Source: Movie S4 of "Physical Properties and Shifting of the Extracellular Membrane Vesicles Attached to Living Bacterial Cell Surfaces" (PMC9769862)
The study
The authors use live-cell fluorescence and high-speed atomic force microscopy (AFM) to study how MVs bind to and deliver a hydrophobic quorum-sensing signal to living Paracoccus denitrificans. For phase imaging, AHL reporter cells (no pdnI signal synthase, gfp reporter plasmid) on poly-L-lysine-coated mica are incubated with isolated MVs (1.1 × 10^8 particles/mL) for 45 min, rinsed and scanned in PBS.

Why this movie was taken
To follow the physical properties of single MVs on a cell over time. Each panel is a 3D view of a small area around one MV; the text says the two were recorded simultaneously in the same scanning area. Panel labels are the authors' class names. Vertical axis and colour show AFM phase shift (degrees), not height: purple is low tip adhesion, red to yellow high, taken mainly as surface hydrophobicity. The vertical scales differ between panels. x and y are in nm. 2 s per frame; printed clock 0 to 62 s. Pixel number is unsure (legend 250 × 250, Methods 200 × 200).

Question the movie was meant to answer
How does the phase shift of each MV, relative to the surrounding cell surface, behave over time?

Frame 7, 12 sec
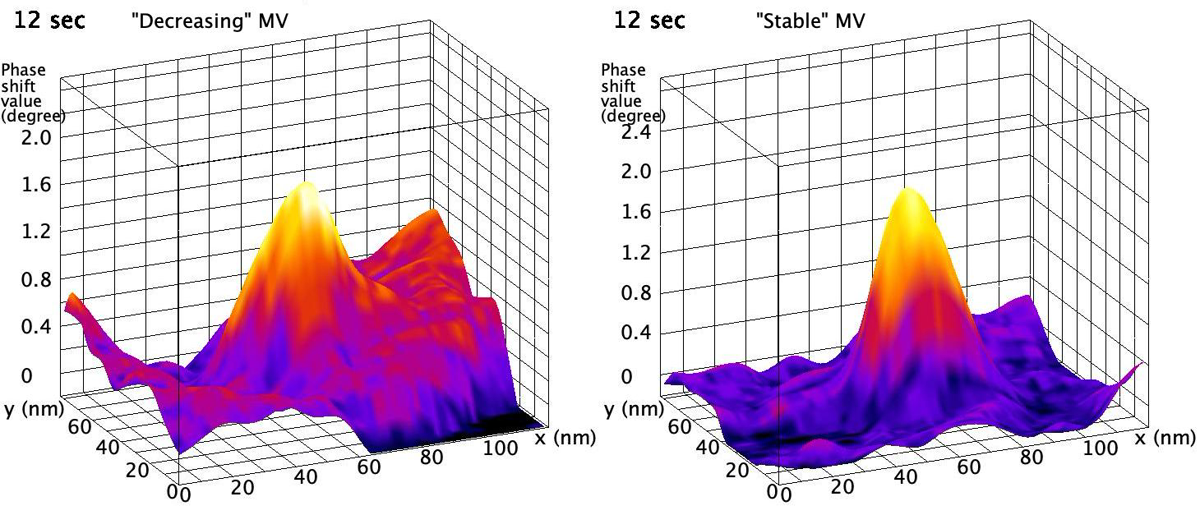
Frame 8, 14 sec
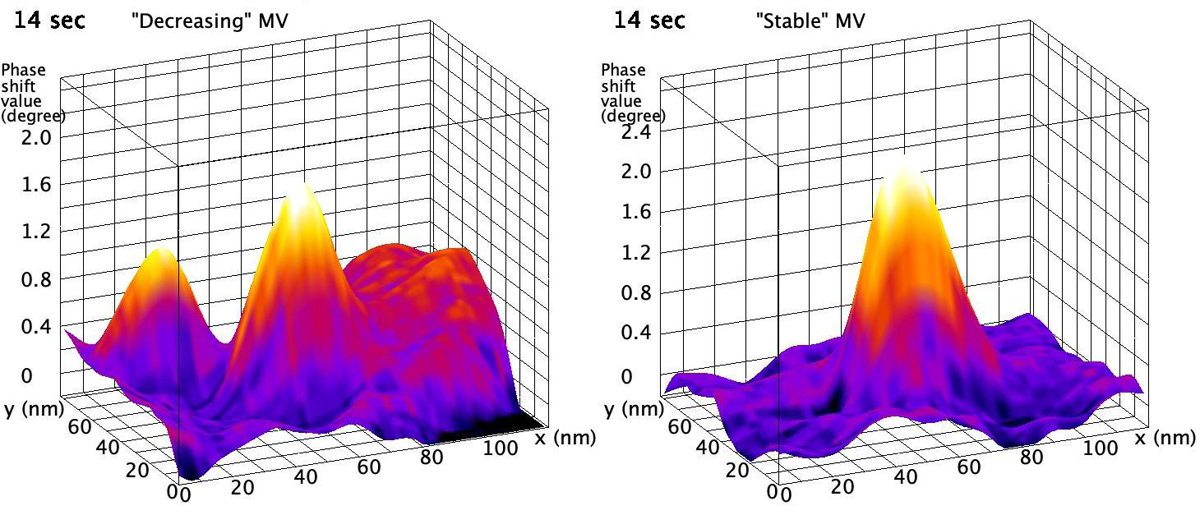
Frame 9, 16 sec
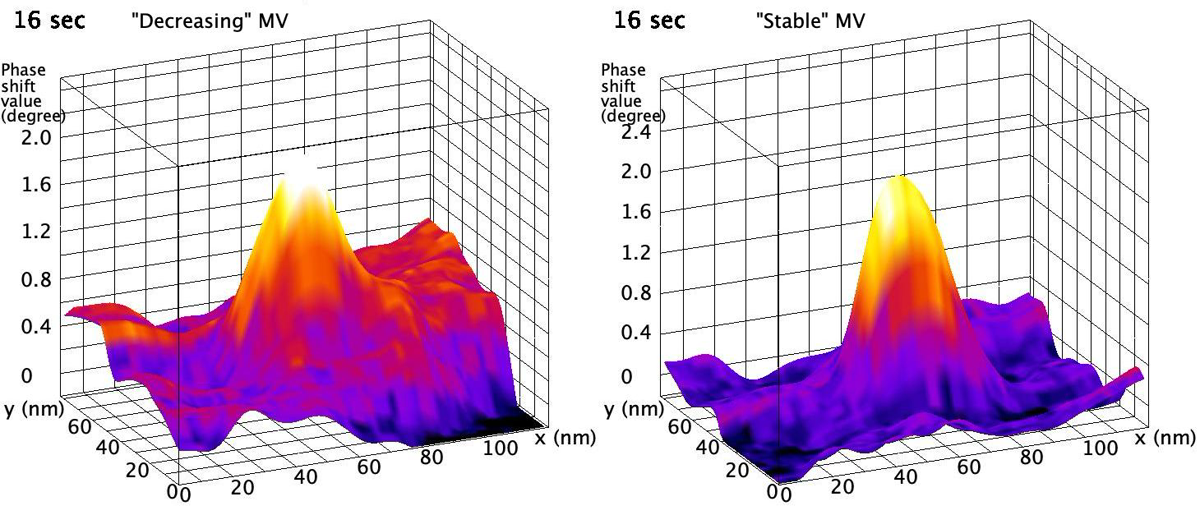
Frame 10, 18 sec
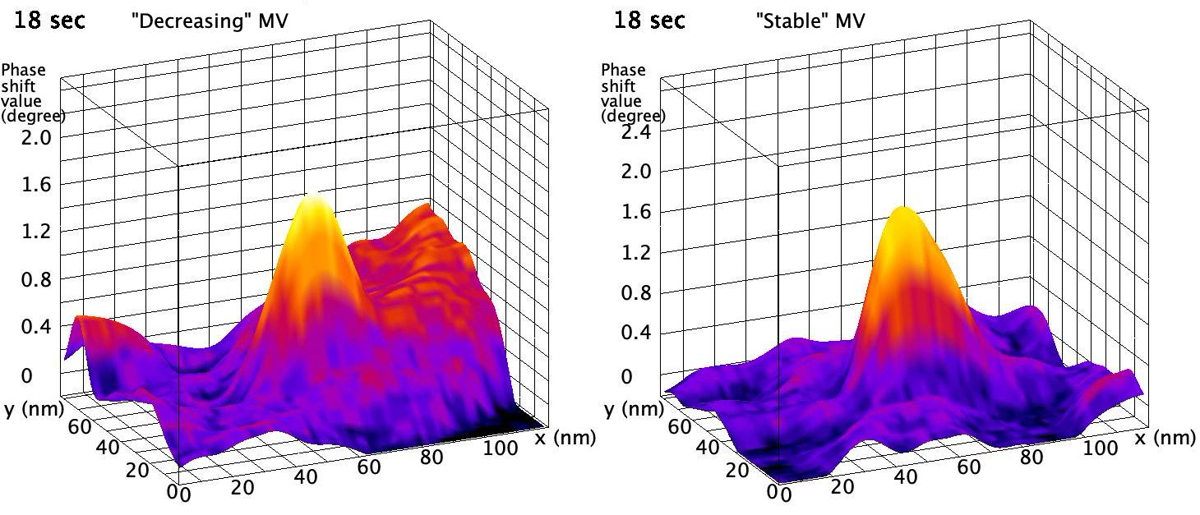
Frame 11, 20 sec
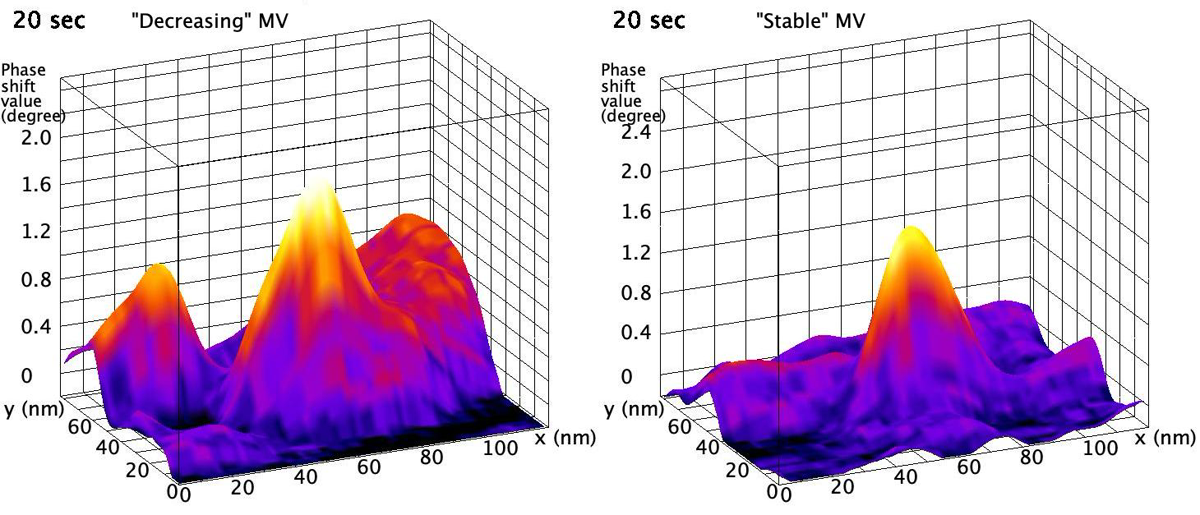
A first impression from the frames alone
A compact adhesive patch repeatedly leaves and returns to one site near the MV. Seen: a raised edge at 12 s becomes a separate peak of about a degree at 14 s, retreats to a strip at 16-18 s, returns at 20-22 s, broadens to the edge at 24 s and is compact again at 26 s. It is absent or nearly so at 28-42 s, only a weak rise marks the area at 44 s, and it is back at 46, 50, 52 and weakly 58 s, while the main MV stays near the same place. Inference: a loosely tethered small vesicle or mobile envelope cluster moves tens of nanometres around a preferred site, crossing the margin of the plotted area. Reversible tethering before firm binding is not described in the background and could be a step in MV capture.

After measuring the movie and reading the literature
A sticky spot blinks beside a bacterial vesicle
On one living bacterium, a small sticky spot about 40 nanometres from a bound vesicle showed up in 8 of 31 scans and shifted by about ten nanometres between its two episodes, but this one recording cannot tell whether it is a loosely held vesicle or a flickering part of the cell surface.

Membrane vesicles carry a hydrophobic signal to Paracoccus cells, and the step between first touch and firm binding is hard to see. The first reader noticed, in a cropped 3D adhesion plot, a patch that comes and goes beside a vesicle.

The deciding tests cannot be run: there is no matching height movie and no phase movie of cells without vesicles. What follows concerns one patch on one cell.

The patch is real. It stands as a separate peak at the listed times. Movie S3 is the uncropped map of the same recording, one frame earlier on the clock (r = 0.86 for the patch at that shift). Registered on two stable vesicles, the spot passes the 99th percentile of quiet-surface windows in 8 of 31 frames, against 0 to 3 in any control window. It lies 32-47 nm from the Decreasing vesicle and looks about as large as bound vesicles.

Simple artefacts fail: it is not brought in by the crop; it has no copy at the same offset beside five other vesicles; it does not follow the brightness of eight other spots; and a steady spot this bright would be detected in 74% or more of frames.

The tethered-vesicle reading is only partly supported. Between episodes the spot shifts by about 10 nm, the largest of all 56 ways to split the detections (P = 0.018), and its scatter exceeds that of injected fixed spots. Landmarks stay within about 2 nm. This is much less than the claimed tens of nanometres, rests on 5 and 3 frames, and fits two neighbouring blinking spots too. Off frames show fading, not travel: a comparable spot lies within 60 nm in 2 of 23, and it is a different one.

Several results go against the patch being special. Two other sites blink in 7 and 8 of 31 frames. Nearness to the vesicle is no more than chance. Its width along the scan overlaps that of bound vesicles. Its timing has no shown link to the vesicle's phase fall.

The paper pictures the spot, unmarked, in Fig 4C and 4D; the passages read do not discuss it. The authors do show a vesicle that moves and then anchors, and say loosely held structures escape their AFM.

My reading: a loosely held small adhesive body, about 0.4; a fixed flickering patch, about 0.35; two fixed spots, about 0.15. Cause and identity are untested.

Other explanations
1. Fixed surface structure or envelope patch with flickering adhesion signal, about 0.35. For: other weak sites on this cell blink about as often; a faint residue near (96,101) remains in the off-frame mean (10.7 against null maximum 8.6); Fig 4D height panels show a bump on that side at all five times, identity unsettled. Against: the 10 nm shift. Simple noise is not enough: an injected fixed spot at the patch's lower brightness is detected in 74%, and at 60 units in 99%, of frames, so its true signal must drop.
2. Two neighbouring fixed spots blinking in turn, about 0.15: fits the shift, not excluded with 8 detections.
3. Different particles binding and leaving at one site, about 0.05: identity between episodes not testable.
4. Tip copy of the Decreasing MV, under 0.03: no matching spot at the same offset beside five other MVs (0-1 frames above threshold; r -0.15 to 0.28), and the patch returns after the MV dims. The shared (-2,-15) offset of blinking spots over two other MVs is not synchronous (r = 0.04, P = 0.85), which does not support a tip copy there either, though it does not exclude one.
5. Crop or drift, under 0.03: the patch is in the registered uncropped map. 6. Global gain or tip change, under 0.05: no correlation with eight other spots (r -0.25 to 0.30, all p at least 0.10).

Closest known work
PMC9769862 (source, opened; nearest): same recording; an MV that moves laterally and is then anchored (Movie S2, height). Left as new: one spot in phase that goes, returns and shifts about 10 nm.
Bos et al. (not opened; known only through the source's Discussion): MVs over 200 nm slide, float or bind on E. coli. Same: loose MV motion at a cell surface. Differs: about ten times larger, fluorescence, no phase data.
PMC10037094 (opened by word search): same group's review of MV heterogeneity by AFM phase; passages read do not describe intermittent spots.
PMC8776902 (not opened, abstract opening only): receptor-based OMV recruitment.
PMC10412626, PMC13748617 (not opened): AFM of bacterial surfaces, no match in the openings.

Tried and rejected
Tip copy of the Decreasing MV: rejected. Crop motion: rejected. Gain change: rejected. Pure detection noise around a steady spot: rejected by injection. Nearness to MVs as meaningful: not supported (area fractions closer 0.19-0.67 for four sites). Link to the MV's phase fall: none (r = 0.19, P = 0.30; against time P = 0.62). Stretching along the scan axis as evidence of dragging: dropped, MVs overlap in width. Repeat in S2: no usable test, the drawn arrow and clock dominate. One re-localisation in a check was spoiled in off frames by the MV tail and not used.

